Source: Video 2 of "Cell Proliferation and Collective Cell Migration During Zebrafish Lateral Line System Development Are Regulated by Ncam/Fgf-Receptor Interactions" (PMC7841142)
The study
The authors ask whether the cell adhesion molecules Ncam1a and Ncam1b have a role in the development of the zebrafish posterior lateral line, a sensory system along the side of the body. They knock genes down with morpholinos and film living embryos.

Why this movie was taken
It is the injection control. The embryo received a standard control morpholino ("Co-Mo"). It carries the transgene ClaudinB::lynGFP, a membrane-targeted GFP that marks the lateral line cells; it is shown in grey. One panel, side view of an anaesthetised embryo in agarose, 10x objective. "PrimI" with an arrowhead in the first frame marks the posterior primary primordium. White arrows without text appear in later frames. Filming began at 28 hours after fertilization, one image every 15 min; the printed clock runs from 00:00 to 16:00, read as hours:minutes. Scale bar 100 µm.

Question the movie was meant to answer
What do the primordium and the other GFP-labelled lateral line structures do over time in an embryo injected with the control morpholino?

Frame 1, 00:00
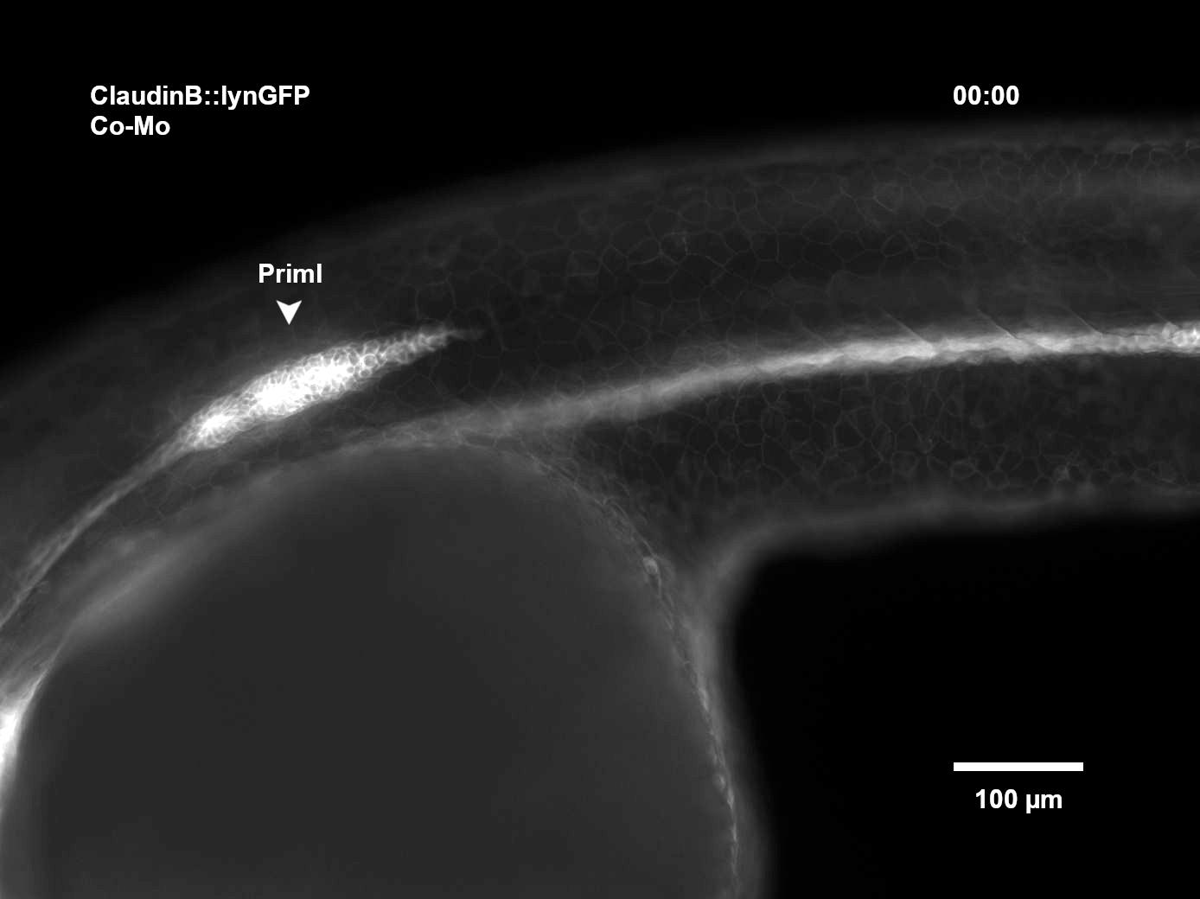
The posterior lateral line begins as a primordium, PrimI, a cohesive group of roughly a hundred cells that leaves the placode behind the ear and migrates toward the tail under the skin. In zebrafish generally, it follows a stripe of the chemokine Cxcl12a along the flank, with Cxcr4b driving migration and Cxcr7b in the rear clearing the ligand so that the group moves one way. Wnt signalling at the front and Fgf signalling behind it organise trailing cells into rosettes, which are left behind as proneuromasts, future sensory organs, linked by chains of interneuromast cells. Sensory axons and glia travel with the primordium.

The experiment asks whether Ncam1a and Ncam1b contribute to this; the control morpholino embryo supplies the baseline for migration and deposition.

At 28 hours, PrimI is already under way over the yolk, a compact body of tightly packed, membrane-outlined cells about 200 µm long, tapering to a tailward tip. A thin labelled strand extends from its rear toward the head, probably trailing cells; no separate proneuromast is evident in view. ClaudinB::lynGFP also outlines polygonal epidermal cells, and the long band above the yolk extension is most likely the pronephric duct, not lateral line. One frame cannot show speed.

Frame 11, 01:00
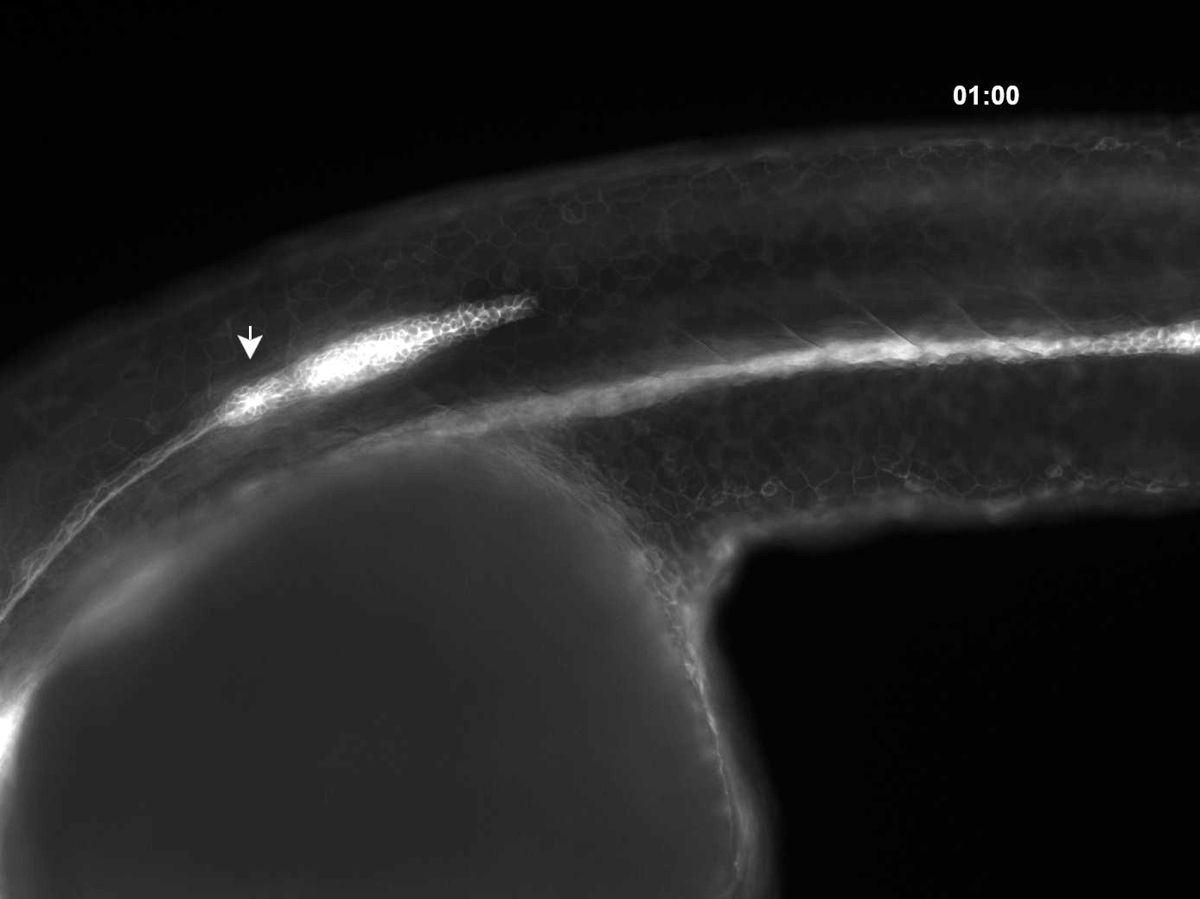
PrimI is beginning to release its first proneuromast in this movie: the rearmost cells are falling behind while the rest keeps heading tailward. The leading tip advances about 60 µm in the hour, but the rear cluster, marked by the authors as proneuromast deposition from 00:45, covers only about 35 µm. A neck of fewer, less crowded cells now joins the two, so separation is incomplete.

The deposited cells converge on a bright centre, as expected of a rosette whose constricted apices concentrate lynGFP-labelled membrane. In other zebrafish work, Fgf-dependent rosettes at the rear lose Wnt activity and slow, while the Cxcr4b-driven front keeps pulling. That probably applies here, though neither signal is visible. The neck cells may become interneuromast cells.

Looking back, this cluster was already a slight bulge at the rear at 00:00, so its assembly preceded filming.

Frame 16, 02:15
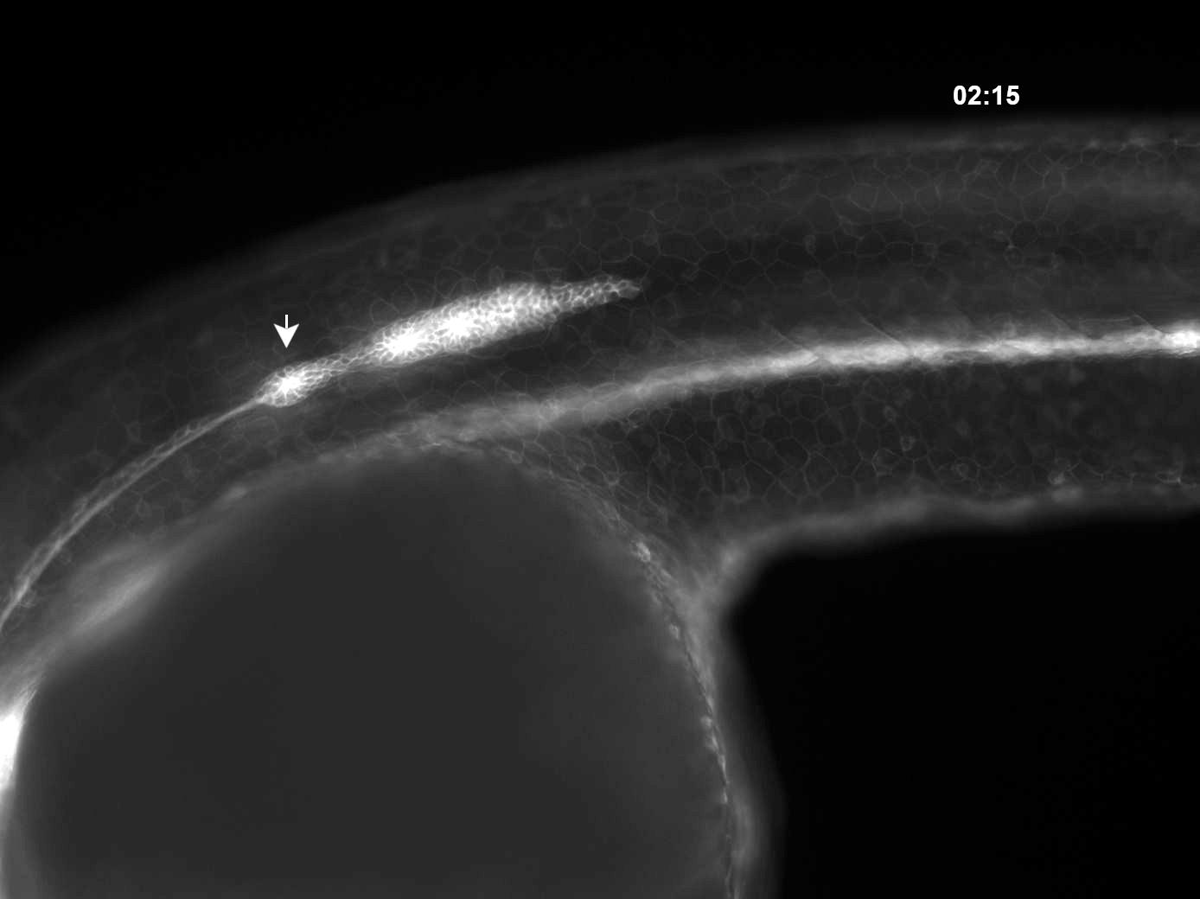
PrimI has now left its first proneuromast behind, linked by a chain of cells, and keeps migrating. The leading tip holds its pace, covering roughly 80 µm in 75 minutes, whereas the deposited cluster moves only about 35 µm and slows progressively, though it still creeps tailward. Deposition here is therefore a gradual loss of speed, not a sudden stop.

The neck has drawn out to a strip about two cells wide, so the intervening cells are probably stretching and rearranging between a moving and a slowing group; these are likely future interneuromast cells. Their continuity shows that adhesion persists while the two groups part. The proneuromast has become rounder, its cells still arranged around one bright apical centre, so the rosette survives release.

Inside PrimI, at least two more bright foci are now distinct. The rearmost is probably the next proneuromast in waiting, though sharper focus from 01:45 may simply reveal rosettes already present.

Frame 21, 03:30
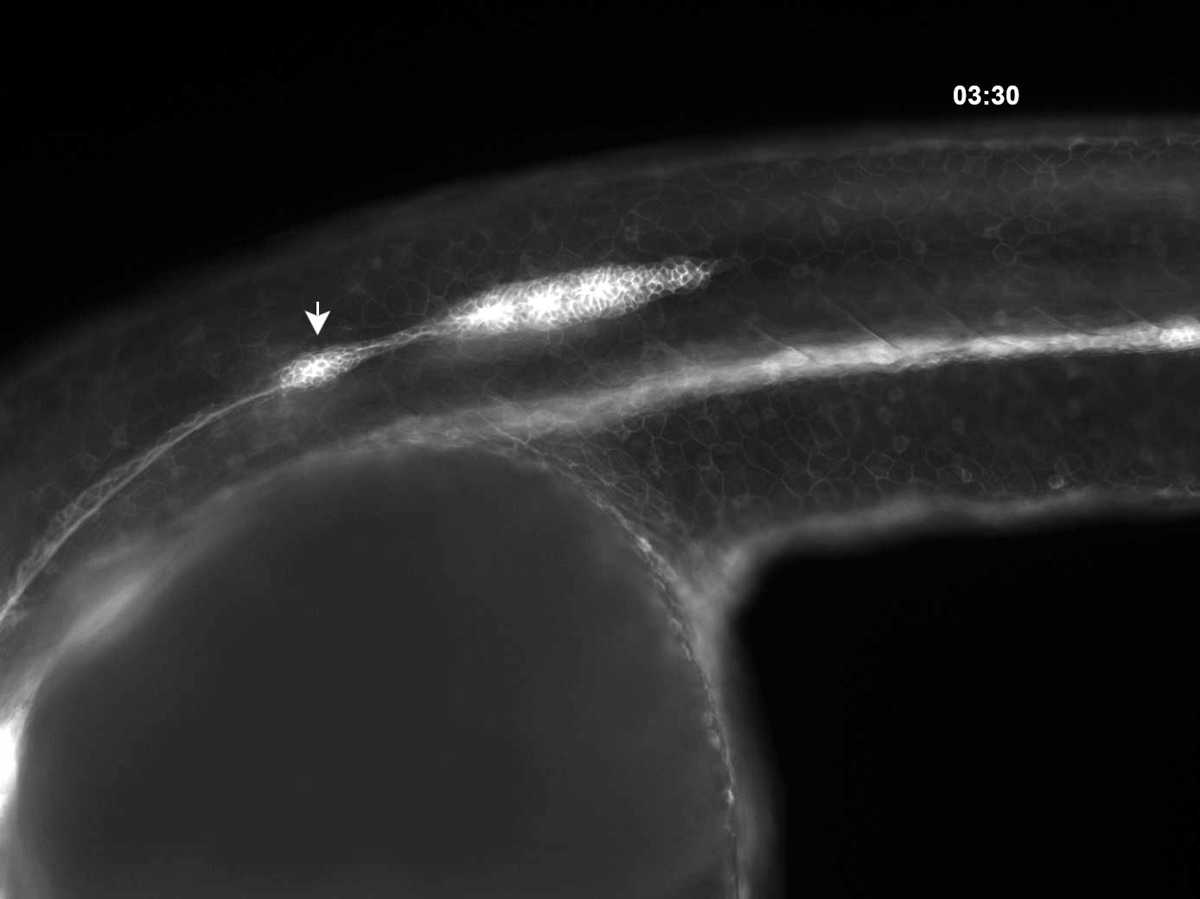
PrimI continues as one cohesive migrating group, now drawing out the cell chain behind it rather than releasing a second proneuromast. Its tip advances about 60 µm in 75 minutes, much as before, and its rear edge and two rearmost bright foci keep nearly the same pace and spacing. A third focus of converging cells is visible ahead of these two by 03:30, so rosette order now extends toward the front. The rosettes are still carried along together: Fgf-driven rosette formation and detachment are probably separate steps, with release awaiting a later change at the rear.

The first proneuromast still creeps tailward, but only by about 20 µm, against 35 µm in the preceding 75 minutes. It goes on losing speed without yet settling. Tension through the chain could be pulling it, or residual migration could persist.

Between the two, the connecting chain lengthens and thins almost to a single strand near PrimI without breaking. Few cells are probably stretching and sliding into line while keeping their junctions, as presumptive interneuromast cells. The proneuromast's central bright spot is less distinct, but changing focus prevents reading this as rosette loss.

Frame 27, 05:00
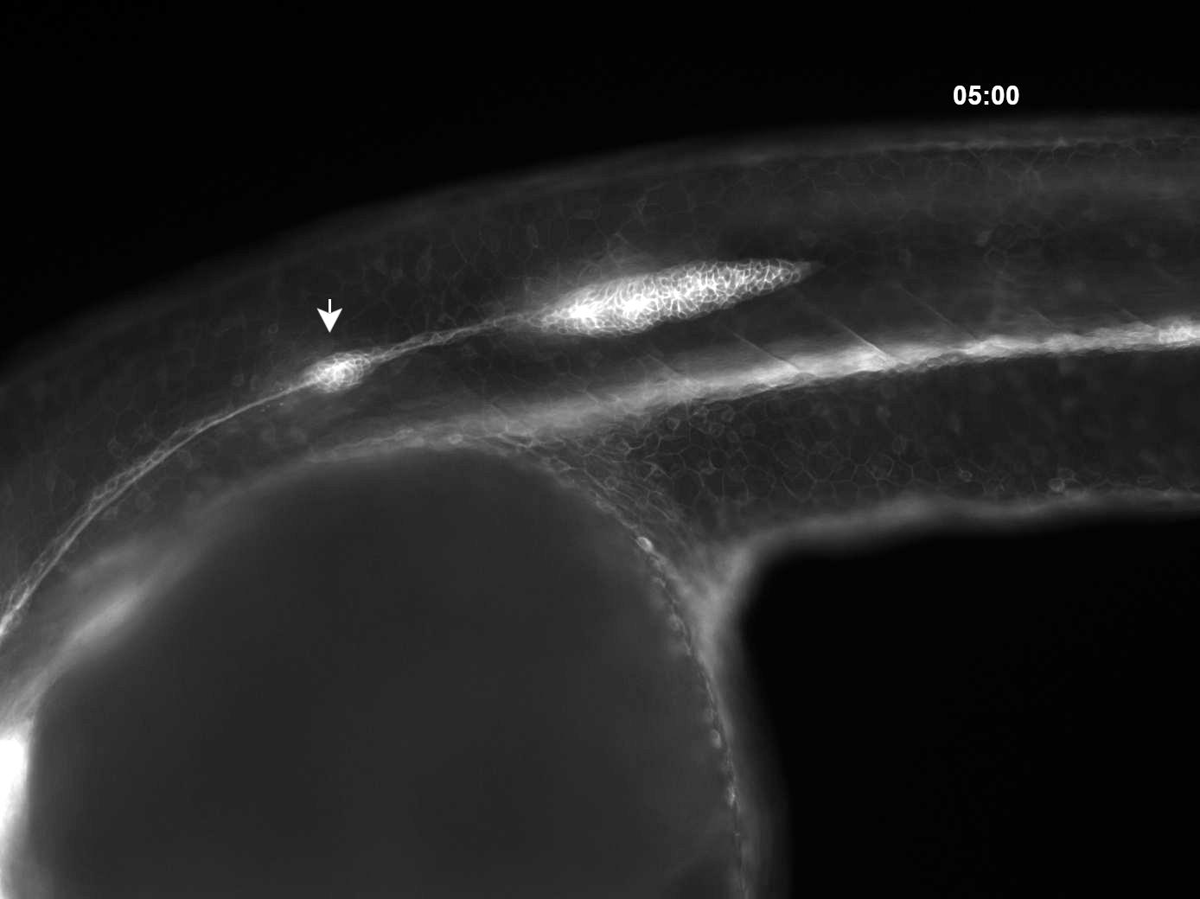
PrimI keeps migrating as one group and pays out more connecting chain, again without releasing a second proneuromast. Its tip advances roughly 75 µm in 90 minutes, close to the earlier pace, and its rearmost bright focus travels nearly as far while keeping its spacing to the next. The rear rosettes are therefore still being carried by the collective, even though they already look organised.

The first proneuromast stays compact and creeps only about 20 µm tailward, slightly slower than before, so it has still not settled. The chain lengthens by more than half yet remains continuous, one to two cells wide. At PrimI's tapered rear edge, a few outlined cells lag behind the rosettes and merge into the chain, so it probably grows by recruiting cells from PrimI as well as by stretching. In other zebrafish work, interneuromast cells are likewise left between successive rosettes. Division within the chain could also contribute but cannot be resolved here.

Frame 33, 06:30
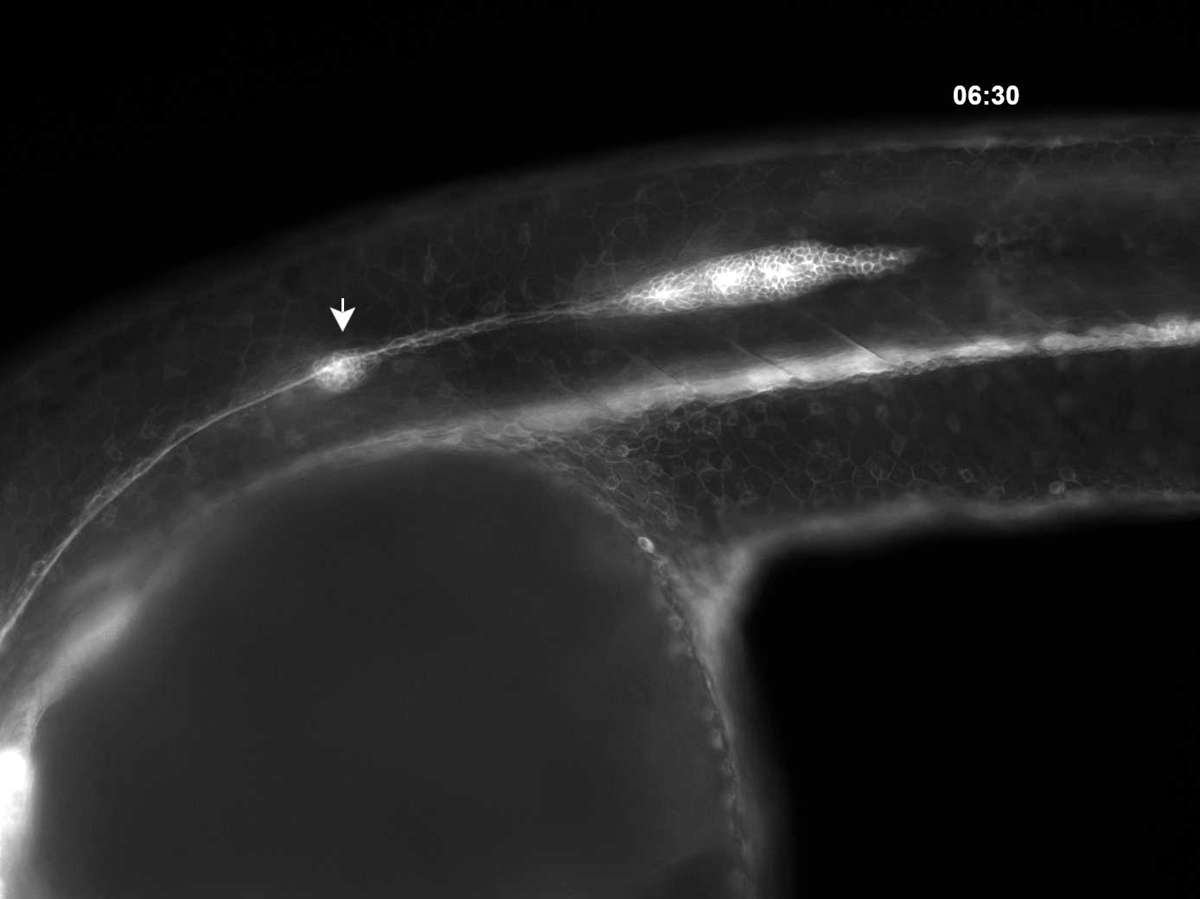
The first proneuromast has now settled: its tailward creep ends at about 05:45, leaving almost no net movement over these 90 minutes, and its cells look rounder and more compact. PrimI meanwhile advances about 80 µm at its usual pace, and the connecting chain lengthens by about 40%, from roughly 150 to 210 µm, thinning without breaking. If tension through the chain caused the earlier creep, it no longer outweighs the proneuromast's anchorage. Loss of residual motility is probably the simpler explanation.

Inside PrimI, the third rosette, already visible by 03:30, keeps its place ahead of the two older ones, its centre sharpening from about 05:30. Better focus may account for much of that, so it shows persistence more safely than new assembly. All three foci travel together, at spacings of about 40–50 µm, so release remains pending.

From 05:45 the leading cells draw out into a narrow file one or two cells wide, probably elongating and rearranging as they pull forward.

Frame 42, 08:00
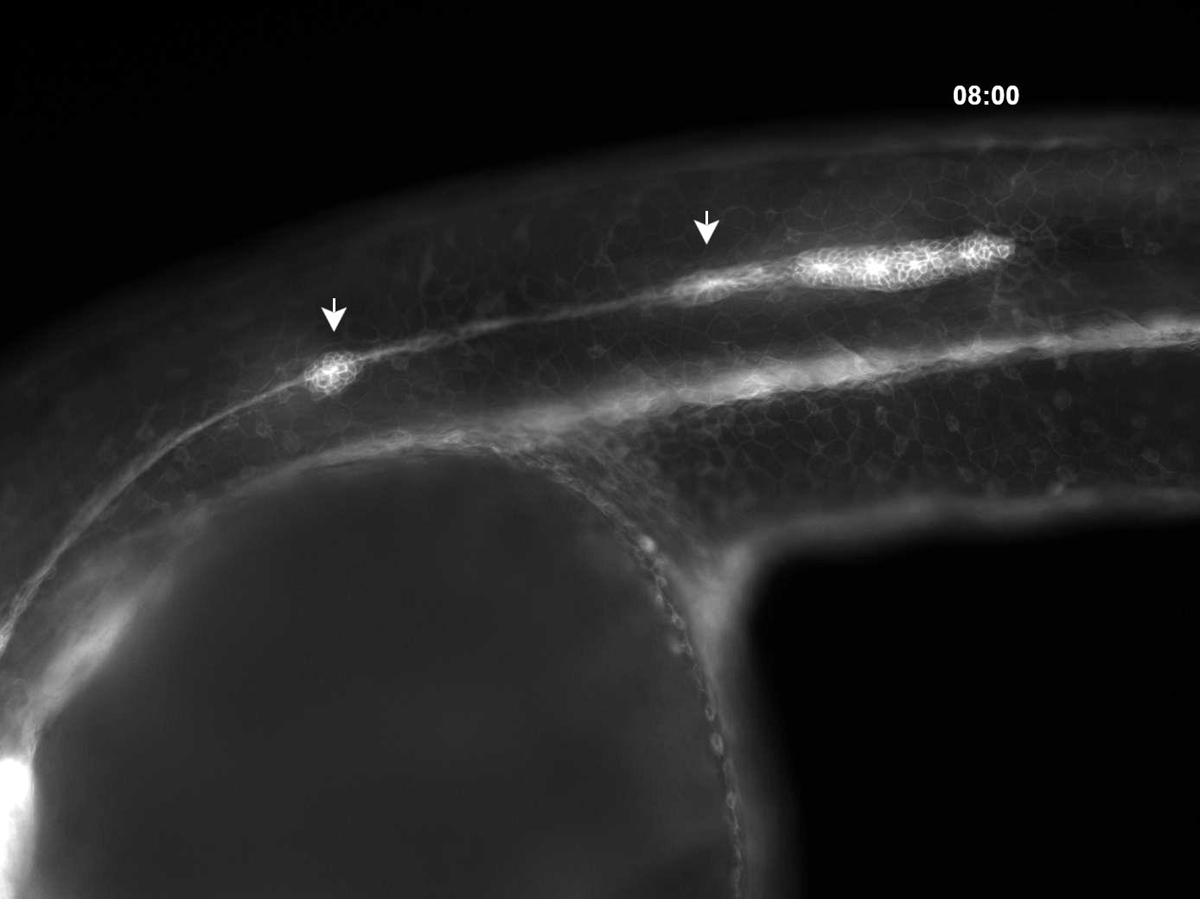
PrimI is now depositing its second proneuromast, about six hours after the first began to lag. The rearmost rosette covers only about 40 µm in these 90 minutes, while the next two rosettes and the leading tip advance about 80 µm. The gap behind the remaining group grows steadily, from roughly 50 to 90 µm, and a neck of fewer, elongated cells spans it by 07:15. This rosette had travelled with PrimI for hours, supporting the idea that assembly and release are separate steps. In other work, falling Wnt and sustained Fgf activity at the rear accompany release, which is probably the case here.

The departing cluster keeps its bright apical centre and its chain to the first proneuromast, which remains settled. PrimI is shorter after giving up these cells.

At the front, the thin file of leading cells reaches ahead until about 07:15, then broadens into a blunt tip, probably as followers catch up. A possible further focus appears ahead of the retained rosettes, suggesting renewal, though changing focus leaves this uncertain.

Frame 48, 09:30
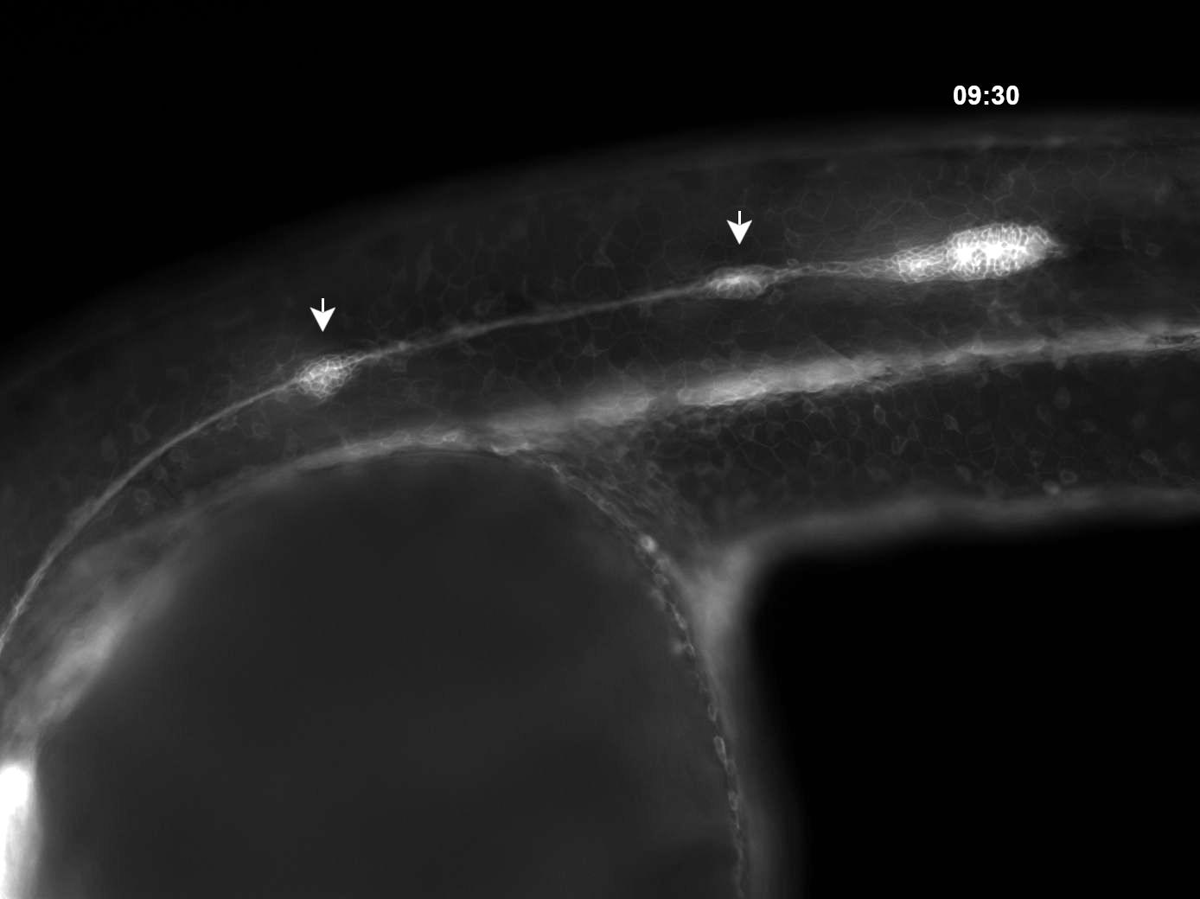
PrimI's leading cells have nearly stalled while its rear catches up, so the group shortens and thickens. The tip gains about 25 µm by 08:30, then only about 10 µm over the next hour. The rearmost retained rosette, however, travels roughly 75 µm over the whole interval, which argues against embryo drift and shows that the rear is not simply towed by the front. In other work, follower cells crawl with lamellipodia of their own (PMC7688310), and leaders slowed by altered Cxcl12a are overtaken by trailing cells, so the group compresses like a concertina and rosette centres draw together or fuse (PMC12190344). The same mechanics probably act here, although why these leaders stall (weaker Cxcl12a guidance, poorer traction, local resistance) cannot be told.

The forward rosettes crowd into one broad oval, their foci converging, while the rear rosette forms a narrower tail. Its narrowing could foreshadow release, but it is closing on the front, not lagging.

The second proneuromast has separated. It creeps about 20 µm, nearly all before 08:45, then holds still as a small spindle. Its link to PrimI lengthens from about 90 to 145 µm and thins to a few elongated, still-connected cells, presumptive interneuromast cells.

